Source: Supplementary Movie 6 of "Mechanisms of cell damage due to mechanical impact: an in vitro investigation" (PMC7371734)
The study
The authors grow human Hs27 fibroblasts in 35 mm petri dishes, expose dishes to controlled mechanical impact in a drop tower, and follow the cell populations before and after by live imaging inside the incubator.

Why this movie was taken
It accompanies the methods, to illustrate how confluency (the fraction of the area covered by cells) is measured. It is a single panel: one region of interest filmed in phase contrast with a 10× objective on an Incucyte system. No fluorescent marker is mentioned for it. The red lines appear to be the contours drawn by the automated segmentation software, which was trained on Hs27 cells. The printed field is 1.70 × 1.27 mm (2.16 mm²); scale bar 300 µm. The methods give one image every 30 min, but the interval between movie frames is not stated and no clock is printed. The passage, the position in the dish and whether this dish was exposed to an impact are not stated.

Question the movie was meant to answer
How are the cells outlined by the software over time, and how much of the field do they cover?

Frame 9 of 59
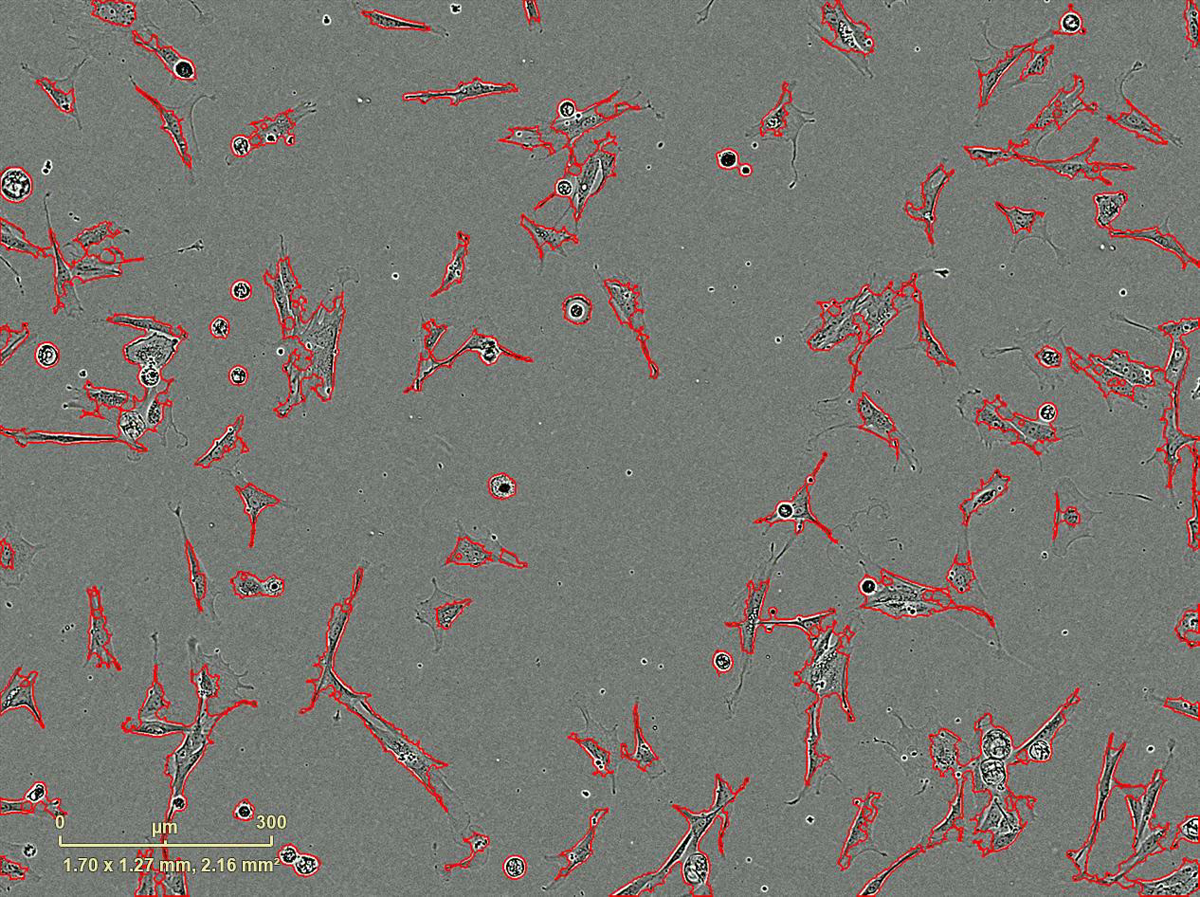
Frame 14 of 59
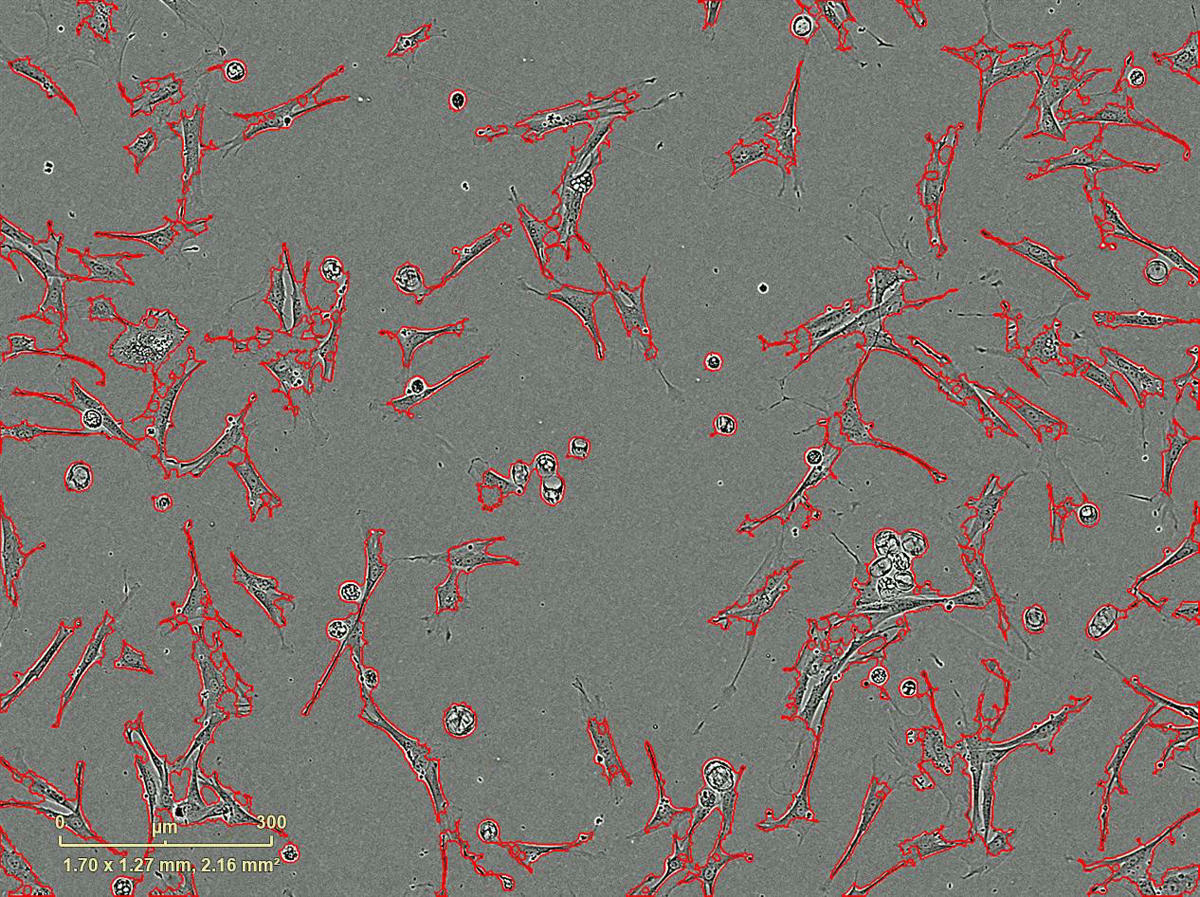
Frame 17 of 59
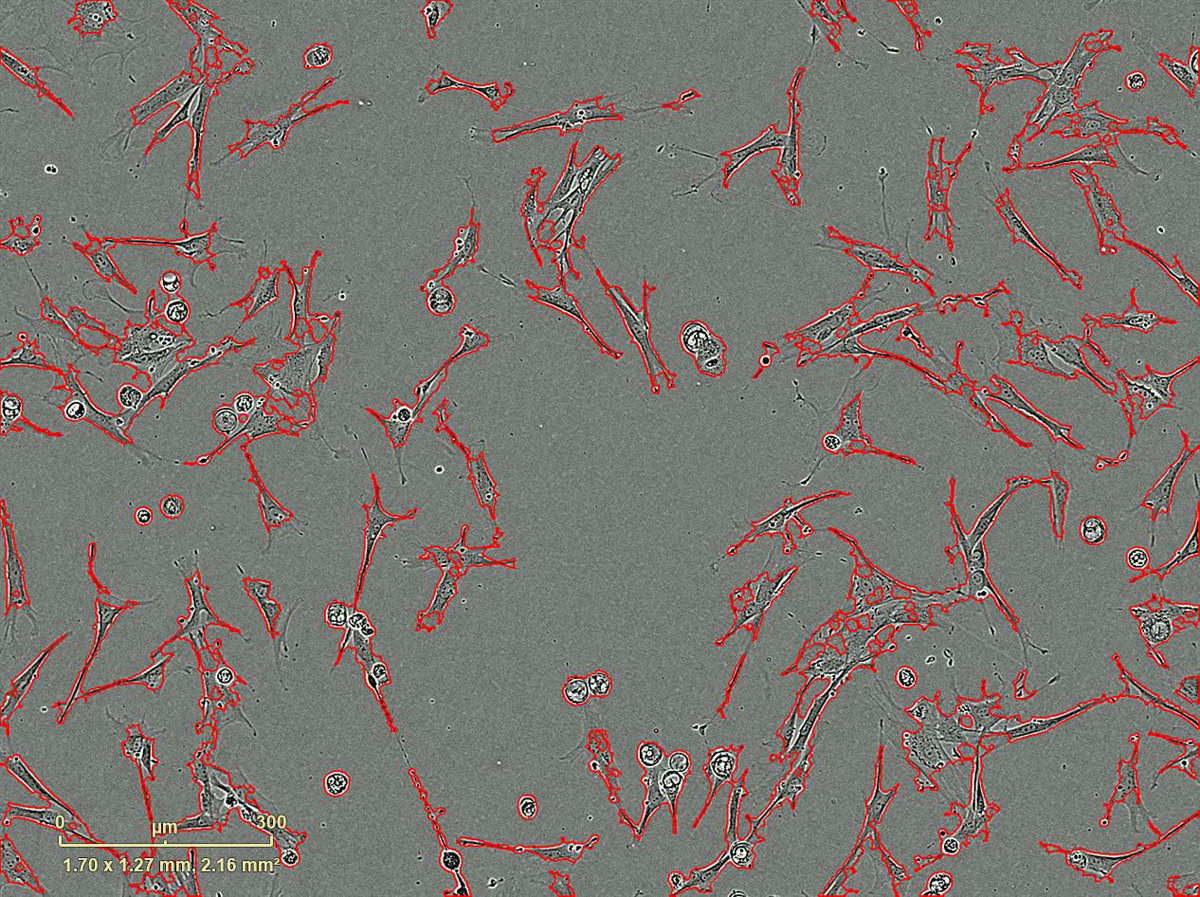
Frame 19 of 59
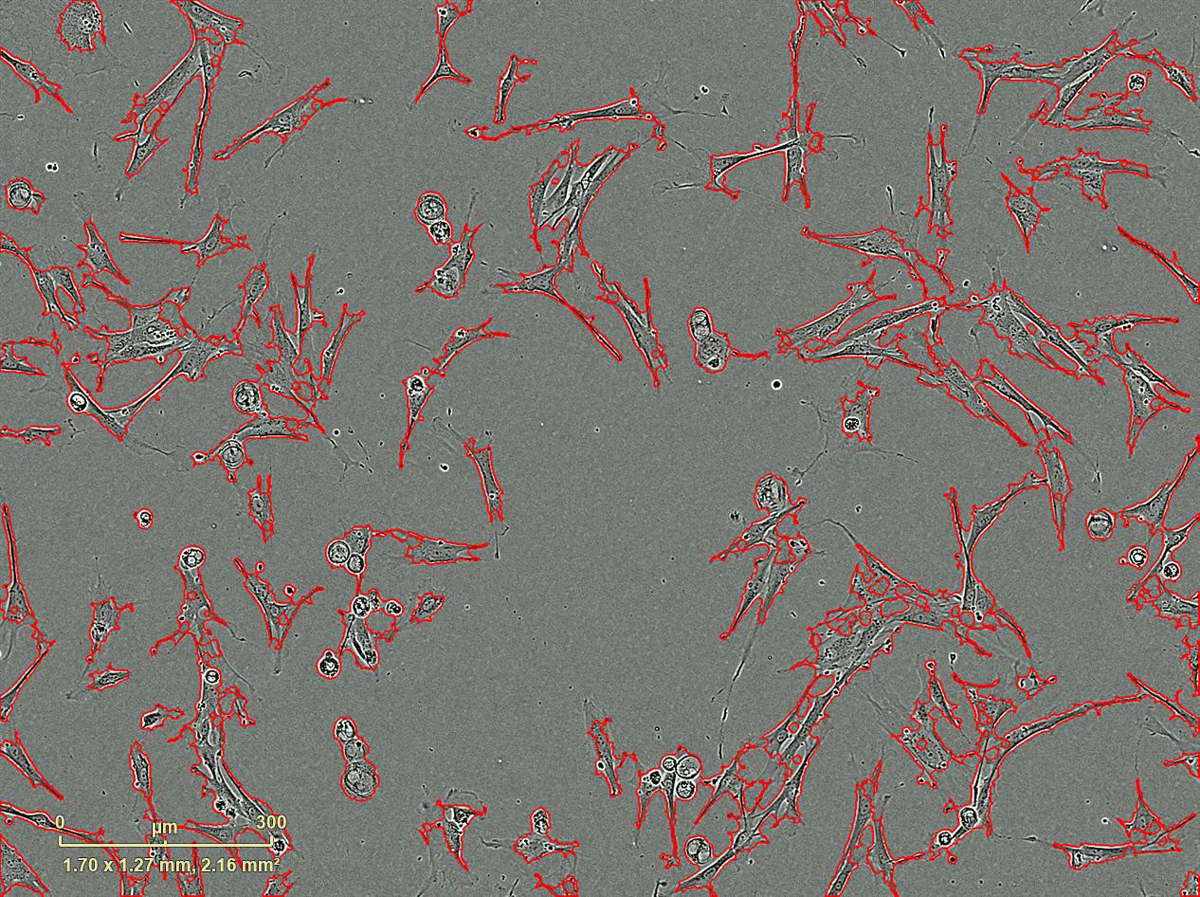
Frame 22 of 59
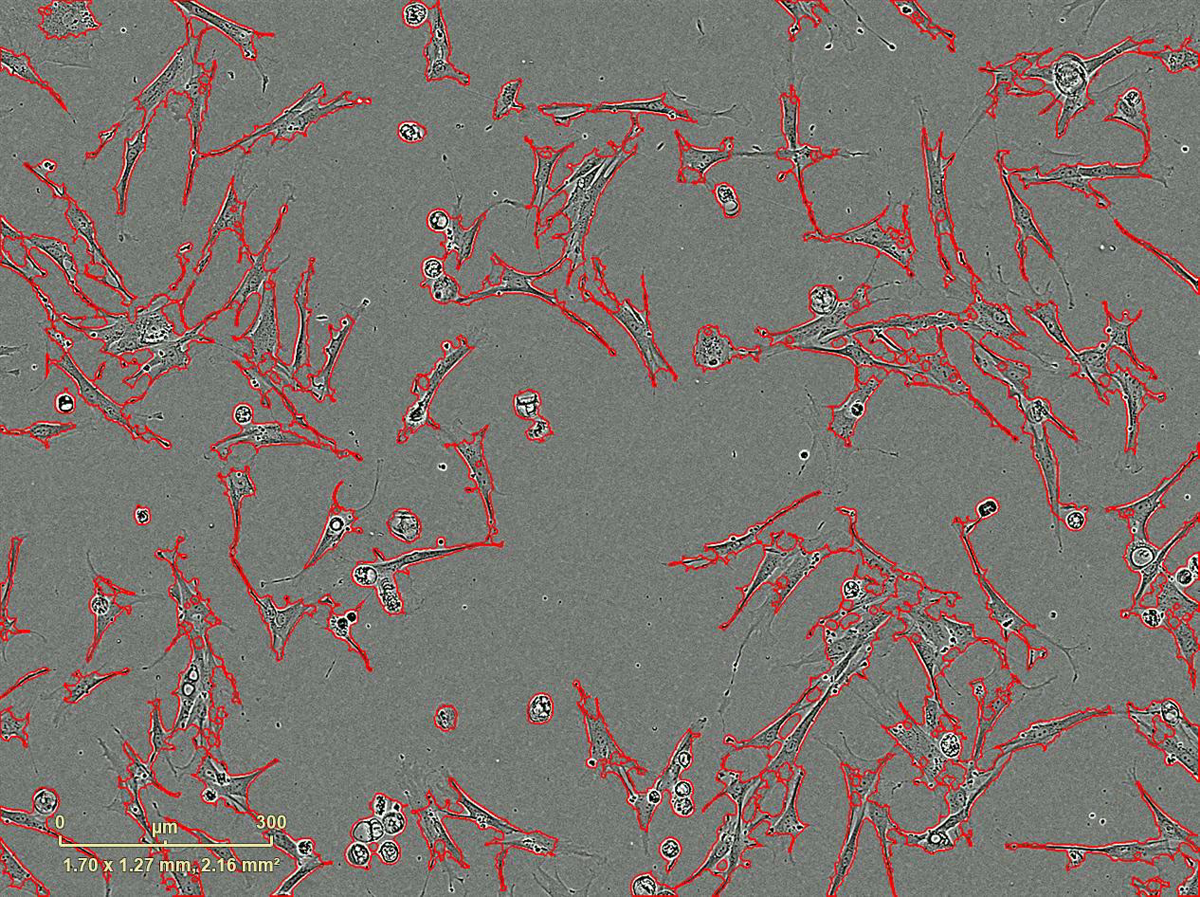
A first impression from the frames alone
A dark sphere rides one fibroblast, appears to pass to a second, then disappears as that cell becomes granular. Seen: a compact haloed sphere sits on the star-shaped cell in frames 8-11 and at its upper end by frames 13-14. It lies where that cell meets a triangular neighbour at frames 14-16, and is on the triangular cell from frames 17 to 22-24 while the first cell moves away without it. The path is continuous, about 170 µm by my estimate from the scale. Around frames 24-25 the sphere loses its halo and the carrier has a coarse granular centre. The notes said only that a few spheres ride on cells. Inference: the sphere could be a dying cell captured and perhaps engulfed, since non-professional phagocytes including fibroblasts can clear dead cells. It could instead be a live late attacher that used neighbours as a substrate and then spread. If engulfment is common, spheres would vanish without detaching, which matters in an impact-damage assay.

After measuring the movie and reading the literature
Round cell rides two neighbours, then probably spreads
In one event, a small round cell sat on one crawling skin fibroblast for several hours, ended up on a second where the two touched, and then lost its round shape; it more likely flattened out alive than was eaten, but nothing in the movie tests whether it was alive.

Three things could not be tested: whether the sphere was alive, whether it lay on or inside its carrier, and whether it was the same sphere across 30-min gaps. What follows about its fate is inference from one event.

Hs27 fibroblasts were filmed soon after seeding, while many were still round. The first reader saw a sphere ride a star-shaped cell, pass to a triangular neighbour and vanish as that neighbour became granular. That sequence is there. A sphere is visible in every frame from 8 to 23, moving at most 28 um per frame and about 178 um in all. It is on the first cell, then at the junction in frames 15-16, then on the second from frame 17 as the first withdraws. Jitter is too small to explain this. At 30 min per frame, stated in the methods and printed on Movie 2 but inferred here, this lasts about 7.5 h. The tracker used hand-placed seeds, and my check for nearby spheres missed most of a visible clump in frame 12, so continuity rests largely on the eye.

At frame 24 the halo goes and a granular patch appears. The reader left engulfment and late attachment open. Later frames favour attachment: the patch widens in frame 25, and by frame 29 two bodies with a bright border occupy the site while the cell above is separately visible. They move apart over frames 31-41, although the lower one meets processes from below. Two comparison cells, chosen by eye, show a sphere becoming a spread granular cell within one or two frames, one of them on bare plastic with no carrier. Granularity alone therefore does not show digestion.

Other evidence goes the other way or is silent. Of five long riders followed in two movies, one probably spread, none was clearly engulfed and four were undecided. One of these ended as a lasting granular mass on a spindle. The sphere also stayed round unusually long and shrank slightly. A clear hand-over was seen in one of two riders in this movie and at none of six sites in Movie 2.

The paper passages, figures and supplement text examined do not report this. The nearest work opened shows astrocytes gathering and engulfing corpses, and fibroblast uptake is known. Only the two-carrier sequence is left as new, in one event. The suggested bias in an impact assay is not supported by it.

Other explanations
1. Dead or dying cell engulfed by the second fibroblast, about 18%. For: fibroblasts can do this; long round period, slight shrinkage, coarse granules; the second rider's lasting granular mass. Against: no persistent internal body seen; the area spreads; two bodies by frame 29.
2. Sphere detached or broke up between frames 23 and 24 and the patch is the carrier itself, about 9%. For: 30-min gap; other riders vanish between frames in Movie 2. Against: by eye the patch is where the sphere was; the template position does not test this because its seed was fixed.
3. Different spheres landing and leaving, about 4%. For: many free spheres, and a clump in frame 12 that the peak count missed. Against: short steps and a sphere seen in every frame.
4. Second body in frame 29 is a daughter of the carrier or an arriving cell, about 2%. Against: no rounding of the carrier was seen; the upper neighbour stays visible.
5. Entosis, about 2%. Against: published cases keep a visible inner cell for hours; none is visible here.

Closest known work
Nearest opened: PMC3312890 (passages read). Astrocytes gather free-floating corpses with their processes and engulf whole dead cells in time-lapse; one corpse is collected by an astrocyte after contact with a neuron. Same: a rounded body sticks to and is moved by a spread cell. Differs: astrocytes, proven dead cells, uptake proven by confocal and electron microscopy.
PMC5712531 (passages read): review stating fibroblasts can engulf apoptotic cells. Differs: Drosophila ovary focus, no hand-over.
PMC5624876 (passages read): entosis in A431 and MCF7, stages of about 1, 7, 3, 3 and over 24 h; the inner cell exited in 4 of 13. Differs: visible inner cell and vacuole, epithelial tumour cells.
PMC4229650 (abstract only): L929 fibroblasts take 8-10 h to spread on matrix proteins. Differs: no carrier cell.
Left as new: only the sequence of two fibroblast carriers followed by probable spreading, in 1 event. Six searches did not find it; that is a thin search.

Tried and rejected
First automatic tracker lost the sphere after frame 7; discarded. A check returned nothing; rewritten as a check. Contour-filled coverage as a timing check was not decisive: assumed intervals of 0.5, 1 and 2 gave correlations of 0.92-0.93; not used. The competing-peak count missed most of a visible clump in frame 12 and is kept only as weak evidence. The fixed seed in frames 24-27 makes the 11 um step to frame 24 no test of position; an earlier draft used it and it is withdrawn.
Second main-movie rider, at about (485,355) px: rides from frame 8, irregular in frames 21-25, then a granular mass on a spindle to frame 37 and beyond; undecided. Movie 2 riders: near (1031,343) and (780,51), present about 6-7 frames then gone by the next, undecided; near (408,117), lost among other spheres, undecided. The (780,51) sphere shifts within a clump of cells, which could be a hand-over but cannot be resolved. The other three sites were not long riders. Sites were chosen by eye in one frame, so the counts are not frequencies.

